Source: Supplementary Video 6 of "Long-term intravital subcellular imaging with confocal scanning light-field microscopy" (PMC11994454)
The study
The authors build csLFM, which adds a scanned line of illumination synchronised with the camera's rolling shutter to scanning light-field microscopy (sLFM), and test it in living mice, Drosophila and zebrafish.

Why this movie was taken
It is part of the neural recording tests. A 4-day-old Tg(huc:GCaMP6s) zebrafish larva, mounted in agarose, is imaged at 20 volumes per second; no stimulus is mentioned. Green is the calcium sensor GCaMP6s (brighter when calcium rises). Three boxed panels, left to right: sLFM, csLFM, cLFM (line-confocal without image-plane scanning). The sLFM and csLFM recordings were made separately (clocks Time 1 and Time 2); cLFM was extracted from the csLFM data. In some frames numbered arrowheads 1-7 mark sites whose ΔF/F traces run below (bars 200% and 100 s); playback is ×22.5 and the clock reaches 00:16:38. Another view, labelled standard deviation over time, maps how much each point's signal varied, not one moment. Scale bar 100 µm.

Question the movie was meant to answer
How do the images and calcium traces of the larval brain compare among the three imaging methods?

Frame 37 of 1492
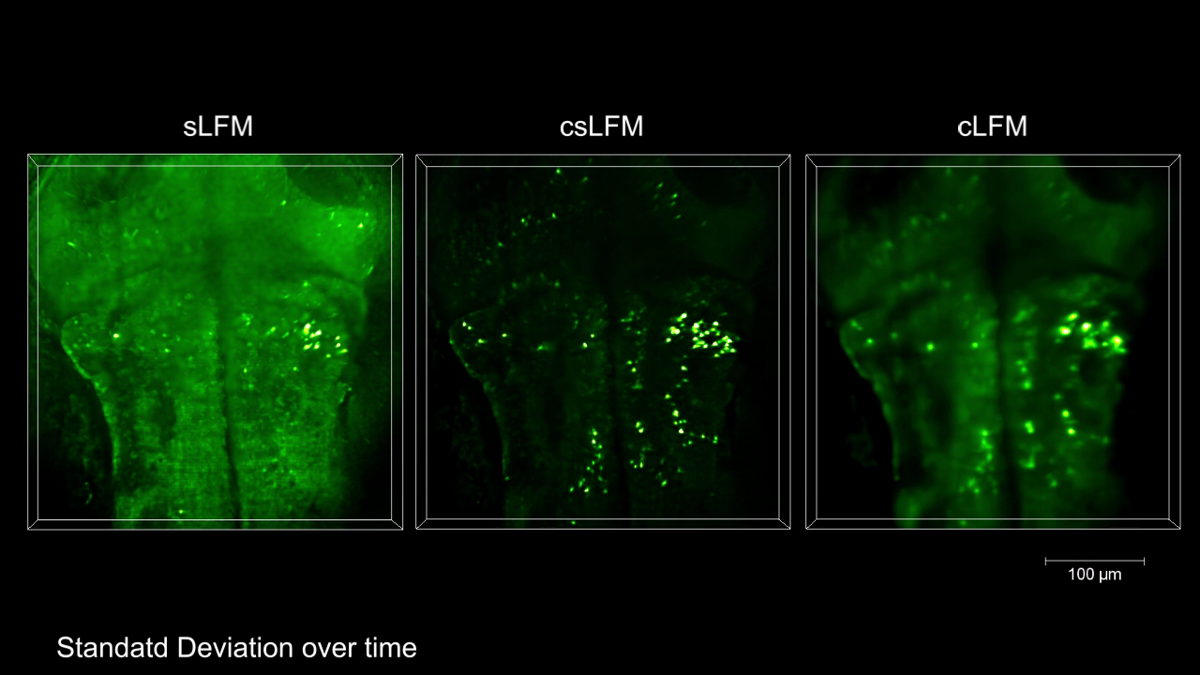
The larval brain seen here is a network of neurons running spontaneously, since no stimulus is mentioned. At four days, the HuC promoter drives GCaMP6s in most differentiated neurons. When a neuron fires, calcium enters through voltage-gated channels, binds the sensor and brightens it; GCaMP6s decays over a second or more, so bursts of spikes merge into one transient. The experiment asks how faithfully each method resolves these transients cell by cell.

The anatomy suggests a dorsal view, with the broad midbrain, probably optic tectum, ahead of a transverse fold, and the cerebellar region and hindbrain behind it, split by a dark midline.

This frame is a standard-deviation map, so it summarises a whole recording: bright somata are neurons whose calcium fluctuated strongly, while silent or steadily firing cells stay dim. Activity is sparse and uneven. A dense lateral cluster just behind the fold dominates one side, possibly cerebellar or anterior hindbrain neurons, and loose columns of variable cells flank the hindbrain midline. csLFM separates these cells, and cLFM blurs the same activity. The sLFM haze is probably largely out-of-focus signal and noise, but because that recording was separate, differences in which cells stand out may also reflect real changes in activity.

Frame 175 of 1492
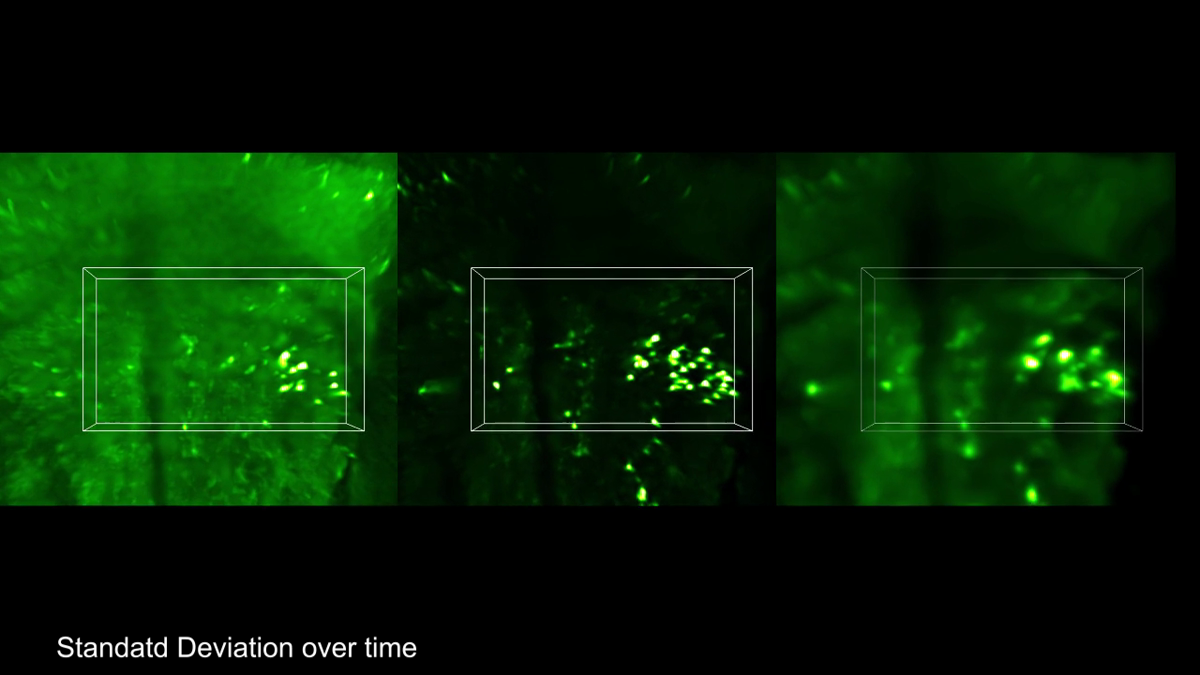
The brain's activity has not advanced here. This is still the summary map, turned slightly and then enlarged around the hindbrain midline and the lateral cluster, so nothing that moves or brightens is a neuron firing.

The closer view shows that the cluster is a group of separate neurons. csLFM resolves roughly twenty-five compact, soma-sized spots with dark gaps between most of them, so each can probably yield its own calcium trace. In cLFM neighbours fuse into fewer than ten blobs, which would mix their transients, while sLFM shows about ten cells above its haze.

The opposite side has far fewer highly variable cells. In other larvae, an anterior hindbrain population is active mostly on one side at a time and switches sides (PMC4841782), but regular alternation should raise variance on both sides over a long recording. This asymmetry may instead reflect persistently one-sided activity, or a tilted mount sampling different depths. The stretched spots near the edges come from perspective, not from neurites.

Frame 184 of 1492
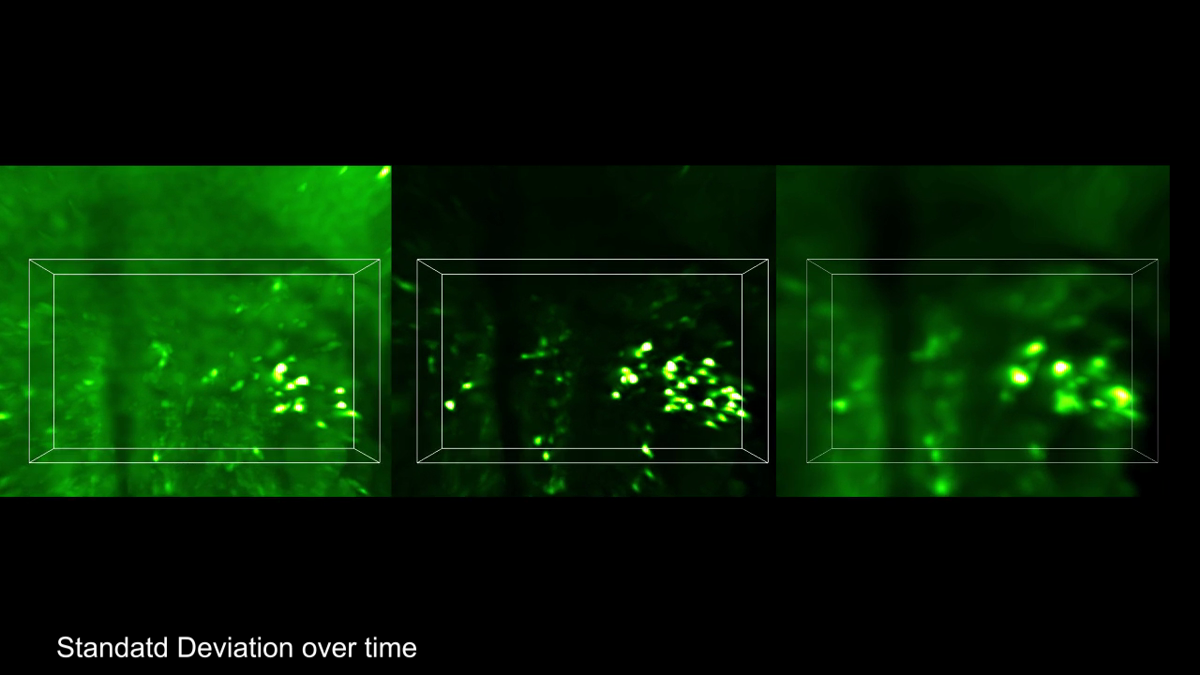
The neurons show no new activity here: the same summary map is simply enlarged further, and every variable cell keeps its relative place and brightness. The lateral cluster therefore remains a record of which neurons fluctuated, not evidence that they fired together. Clustered somata may share inputs or a common lineage, but only their time traces could show whether their calcium rises are synchronous.

The closer view adds something about the weaker cells beside the hindbrain midline. csLFM shows them as small, separate spots on a dark background, whereas cLFM spreads the same activity into broad, cloudy bands. Those bands could be mistaken for fluctuating neuropil, the mesh of axons and dendrites, but because both images come from one recording, they are probably mostly blurred signal from scattered cells. Diffuse neuropil activity too weak to stand out in csLFM cannot be excluded.

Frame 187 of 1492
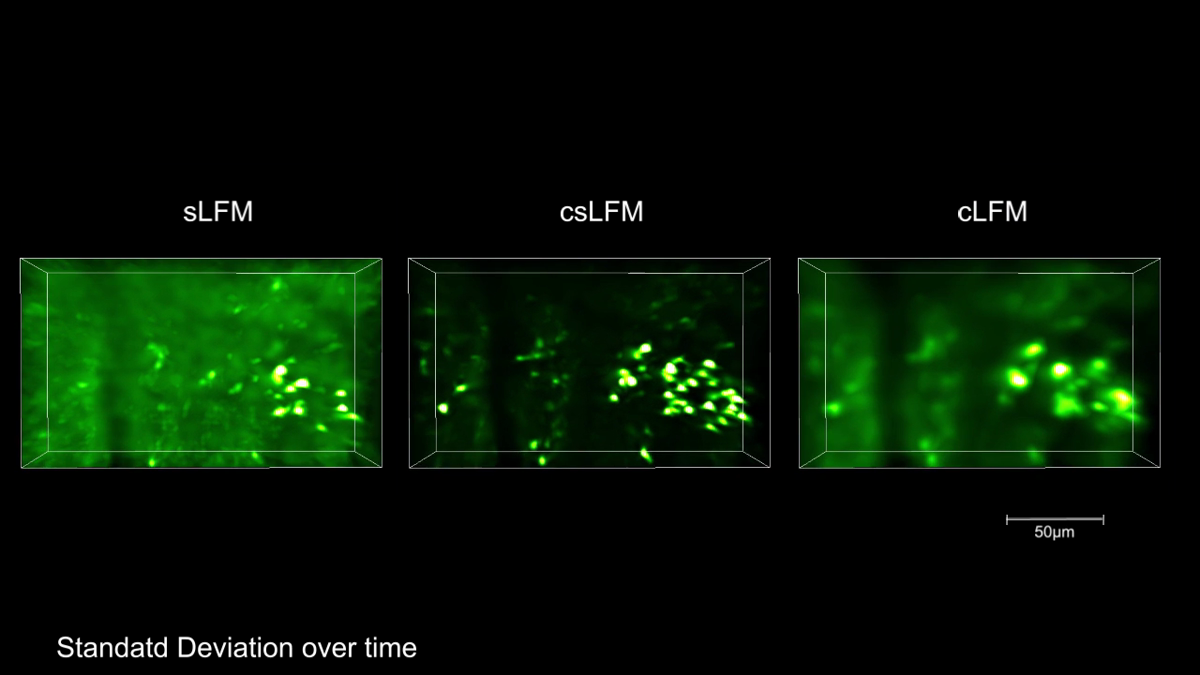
The neurons' activity does not change here. The summary map is cropped to the hindbrain block around the lateral cluster, so the cells lost at its margins were cut away and did not fall silent.

The new 50 µm scale bar does let the cells be sized, roughly, given the perspective. In csLFM the variable spots are mostly about 4–7 µm across at half their brightness, which fits small larval zebrafish neuronal somata and supports reading each as one cell body. In cLFM they are mostly 6–10 µm, and some stretch beyond 12 µm, wide enough to merge a neuron with its neighbours. The cluster covers about 70 by 45 µm and lies some 60–125 µm from the midline, so the most variable neurons form a compact lateral group, well apart from the weaker columns flanking the midline. That position fits a lateral cerebellar or anterior hindbrain population, but without a cell-type marker its identity remains a guess.

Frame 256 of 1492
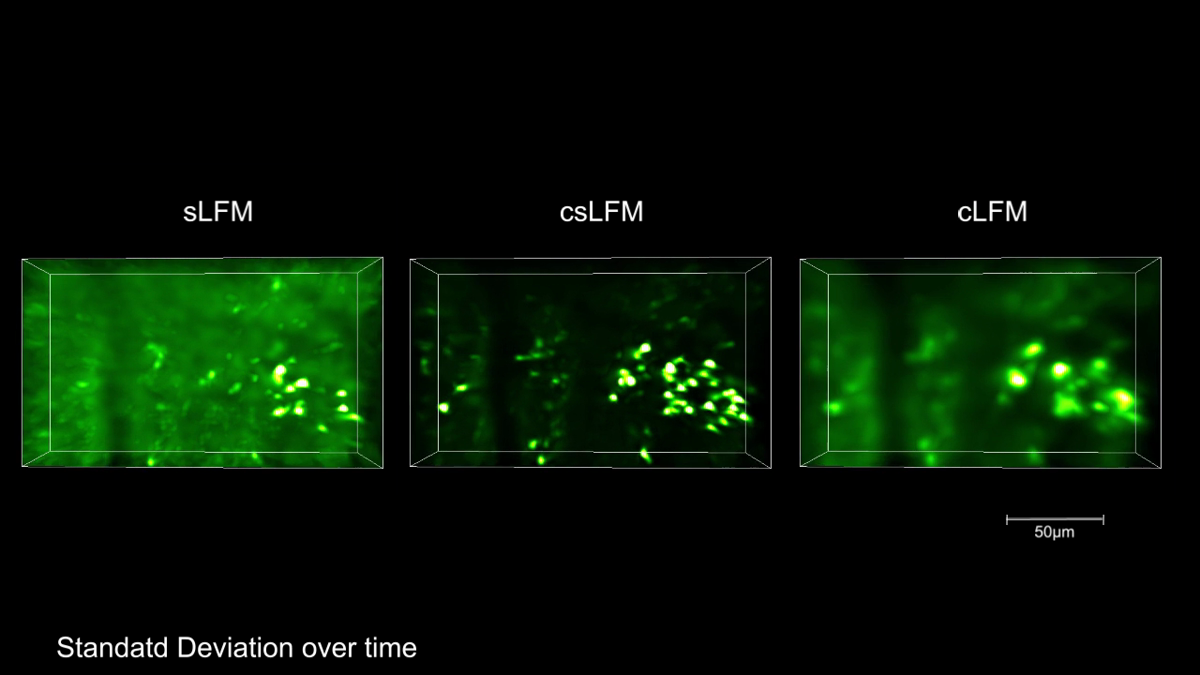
The neurons show no new activity here: the same summary map rocks from side to side and returns almost to its starting view, with every variable cell keeping its brightness. The rocking does add some depth information. Cells in the lateral cluster shift slightly against one another, so the fluctuating neurons probably occupy several depths rather than a single sheet. That would fit the larval hindbrain, where somata are packed in layers.

The spots also look broader from one side and narrower from the other, most clearly in sLFM. Real somata are roughly round, so this probably reflects signal stretched along depth by the optics, although two cells stacked at different depths could look similar. The 4–7 µm estimate from csLFM is therefore a lateral size only, and neurons lying directly above one another could still mix their calcium signals. Whether clustered cells fire together remains untested until their time traces appear.

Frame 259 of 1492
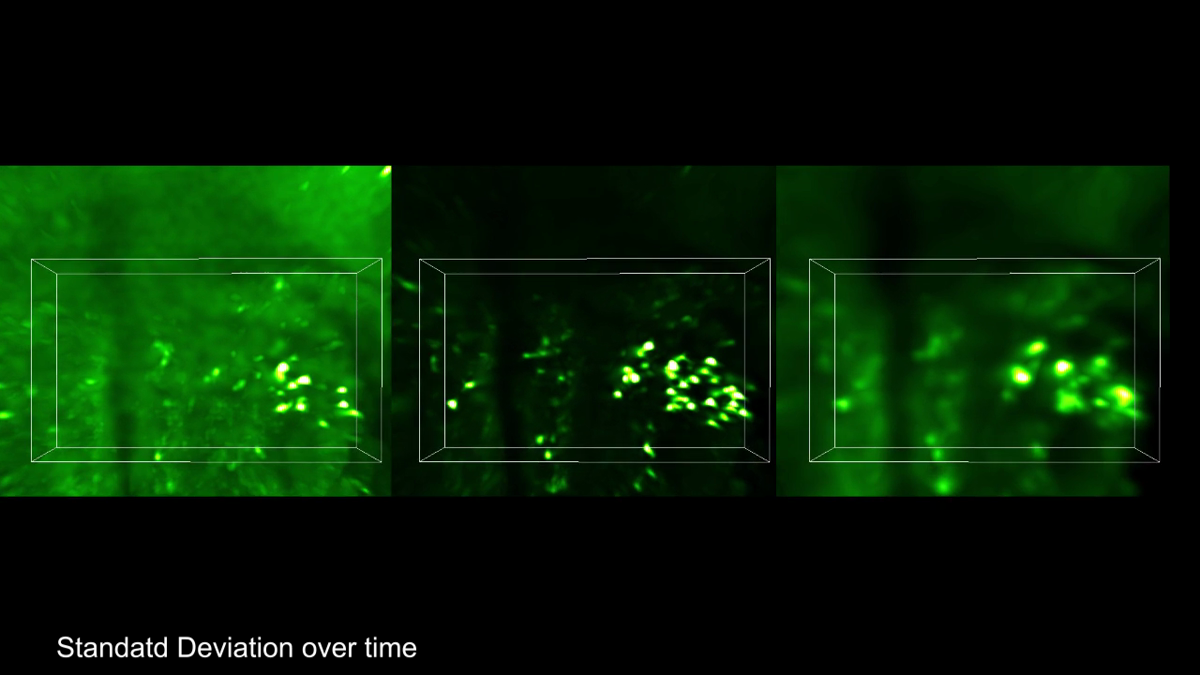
The neurons show no new activity: this is still the summary map, and the cells reappearing around the hindbrain block were hidden by the crop rather than newly active.

The restored surroundings show that the lateral cluster is a real local group, not a product of where the block was cut. In csLFM, the tissue just ahead of it and the narrow strip beside it hold few strongly variable cells, whereas the weaker column flanking the midline continues backward past the block. Its cells may therefore belong to a population extended along the hindbrain, while the cluster looks more like a restricted nucleus or cell group, though one map cannot establish either identity.

The tissue ahead of the cluster is hazy in sLFM but nearly dark in csLFM. That haze is probably mostly background fluctuation rather than widespread neuronal activity, although the separate recordings leave a real difference possible.

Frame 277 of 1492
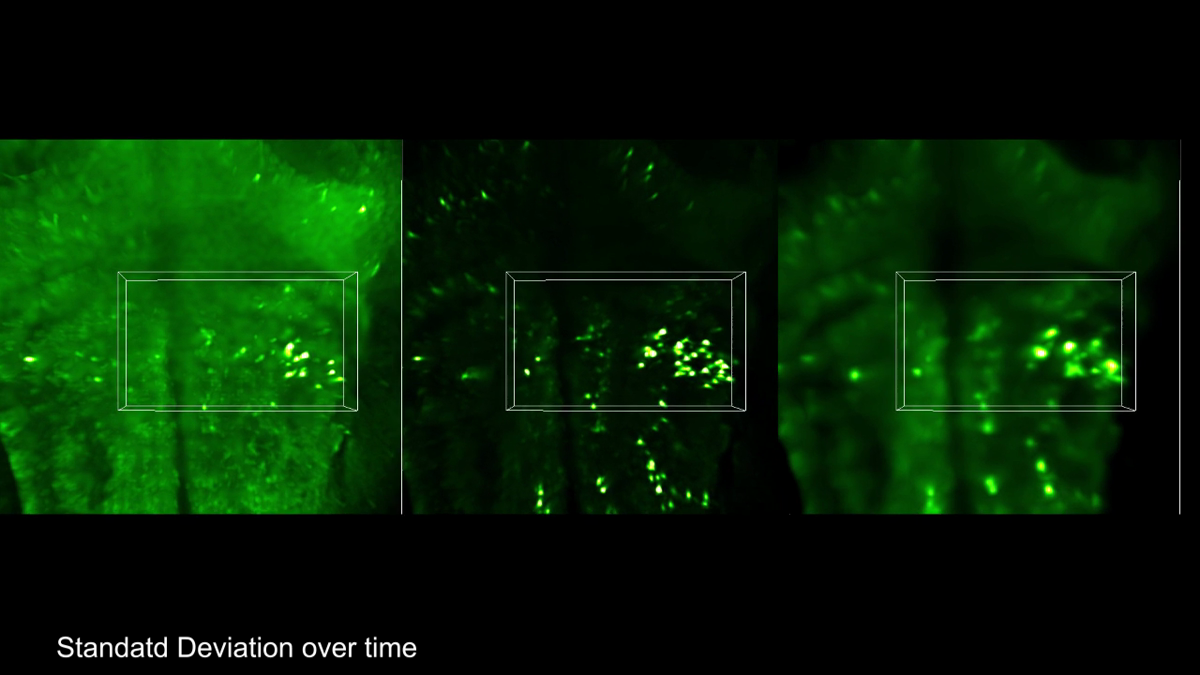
The neurons show no new activity: the summary map is only zoomed out, so the cells appearing behind the block come into view rather than switch on.

The wider view changes how the lateral cluster reads. In csLFM, a loose string of strongly variable neurons lies further back on the same side, roughly in line with the cluster's inner edge, with only an isolated cell or so between them. The cluster may therefore be the dense front of a longer column, which weakens my earlier suggestion of a restricted nucleus. In other larvae, hindbrain neurons form lengthwise stripes sharing transmitter type and birth order, so this alignment could reflect such a stripe, but no marker here tests that.

The opposite side also has a small group beside the posterior midline, so the asymmetry is strongest at the cluster's level. These posterior cells barely stand out in sLFM, either because haze hides them or because they were quieter in that separate recording.

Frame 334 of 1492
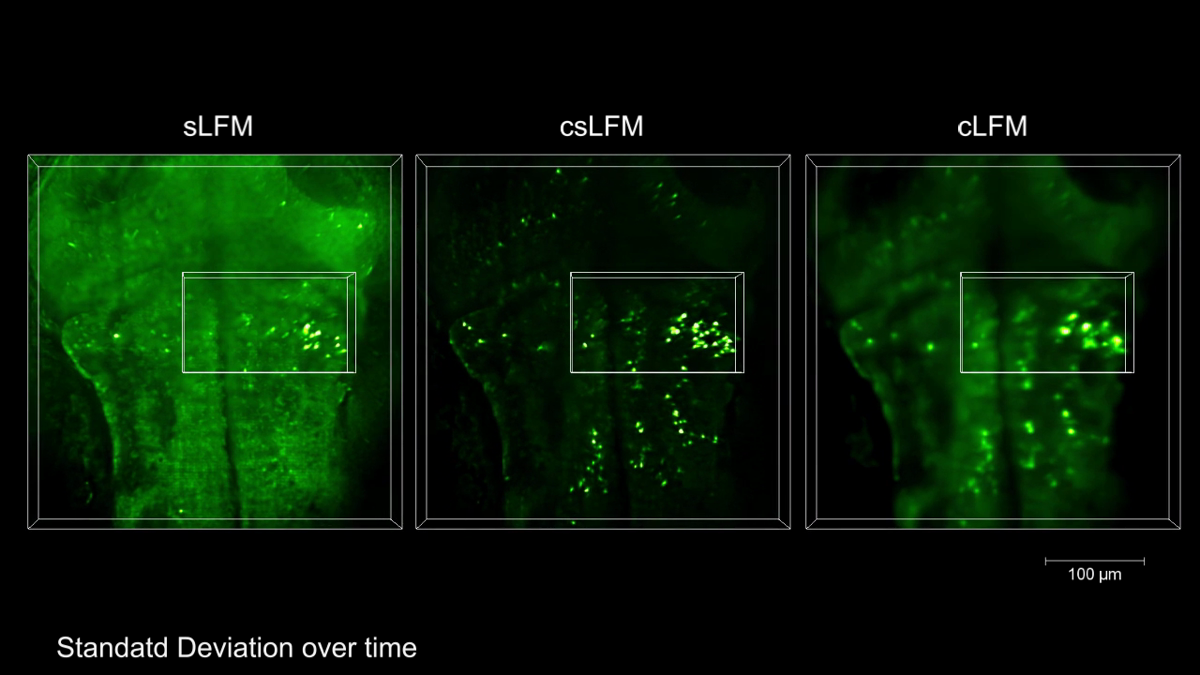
The neurons show no new activity: the same summary map pulls back to the whole volume, so cells appearing at the back and sides are only coming into view.

With the posterior hindbrain included, csLFM shows that variable neurons occupy both sides of the midline. The opposite side's posterior group, which I called small, is a sizeable column about 20–45 µm from the midline. The one-sidedness is therefore concentrated at the level of the lateral cluster, which argues against a tilted mount dimming one whole side. Even there, the opposite side has a few scattered variable cells at roughly matching distances, perhaps a less active counterpart, though uneven sampling in depth could still contribute locally.

In sLFM, a thin bright rim follows the brain's lateral edge. Slight tissue movement would raise variance at such a boundary, so this signal need not be neuronal firing; fluctuating fluorescence at the edge is the alternative.

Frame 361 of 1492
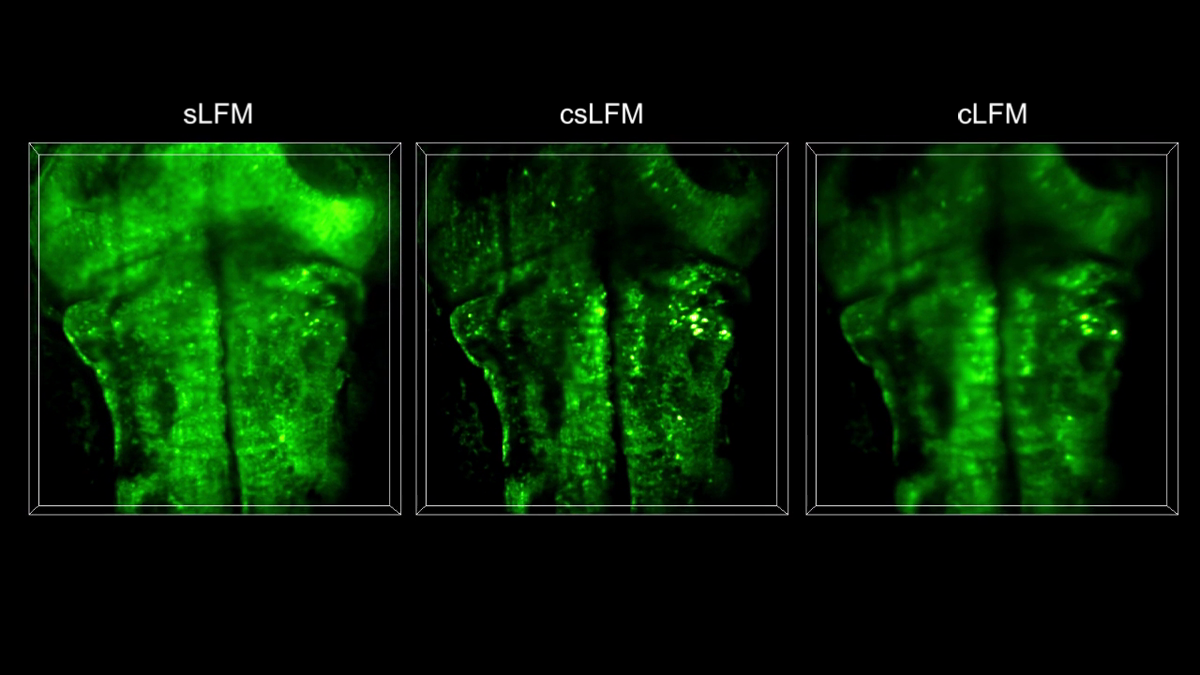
The tissue brightening here is not a burst of firing. The summary map dissolves into a fluorescence view, probably a single moment although no clock is shown, so signal now reflects how much GCaMP6s each neuron holds as well as its calcium.

Comparing the two views separates bright neurons from variable ones. In csLFM, cells lining the hindbrain midline just behind the fold form bright, nearly continuous columns, yet they were weak in the map. They probably have high expression or steady resting calcium. Many posterior neurons that stood out in the map are now inconspicuous, as expected of cells that are dim at rest and have occasional large transients. In the lateral cluster only a subset is bright, so its members may not be equally active at this moment, though unequal expression could look the same.

The lateral rim is also bright here, in csLFM too, which fits my suggestion that slight movement of a fluorescent edge produced its variance.

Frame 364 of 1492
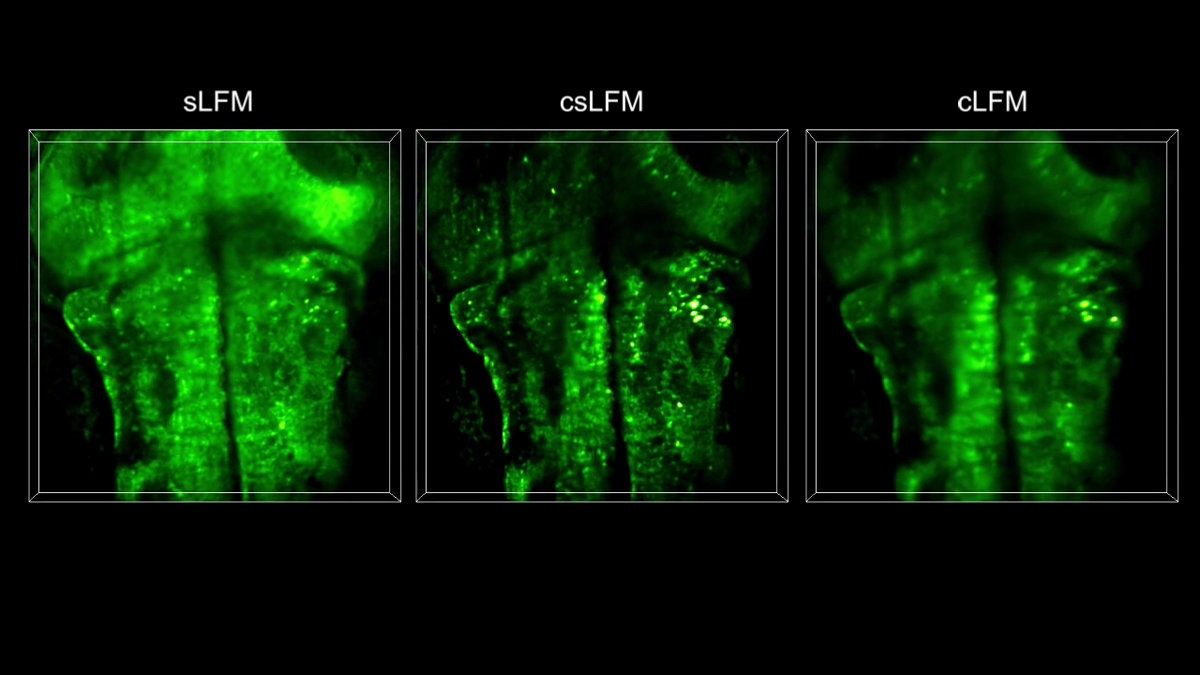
The neurons show no convincing change in calcium. The whole volume is simply repositioned, and the bright cells of the lateral cluster and midline columns keep their places and nearly the same brightness. Without a clock, I cannot tell whether recording time has advanced, so this steadiness does not show that the network is quiet.

The view does add a caution about the midbrain. In sLFM, the tissue ahead of the fold glows broadly, with a strong patch on the cluster's side. In csLFM the same region is much dimmer, with scattered small spots and a row of probable somata along one margin. The sLFM glow is therefore probably mostly fluorescence from other depths, including densely labelled cell bodies and neurites, rather than a local calcium rise. Such background would also shrink ΔF/F by raising the baseline. Because the recordings are separate, a real difference in midbrain calcium remains possible.

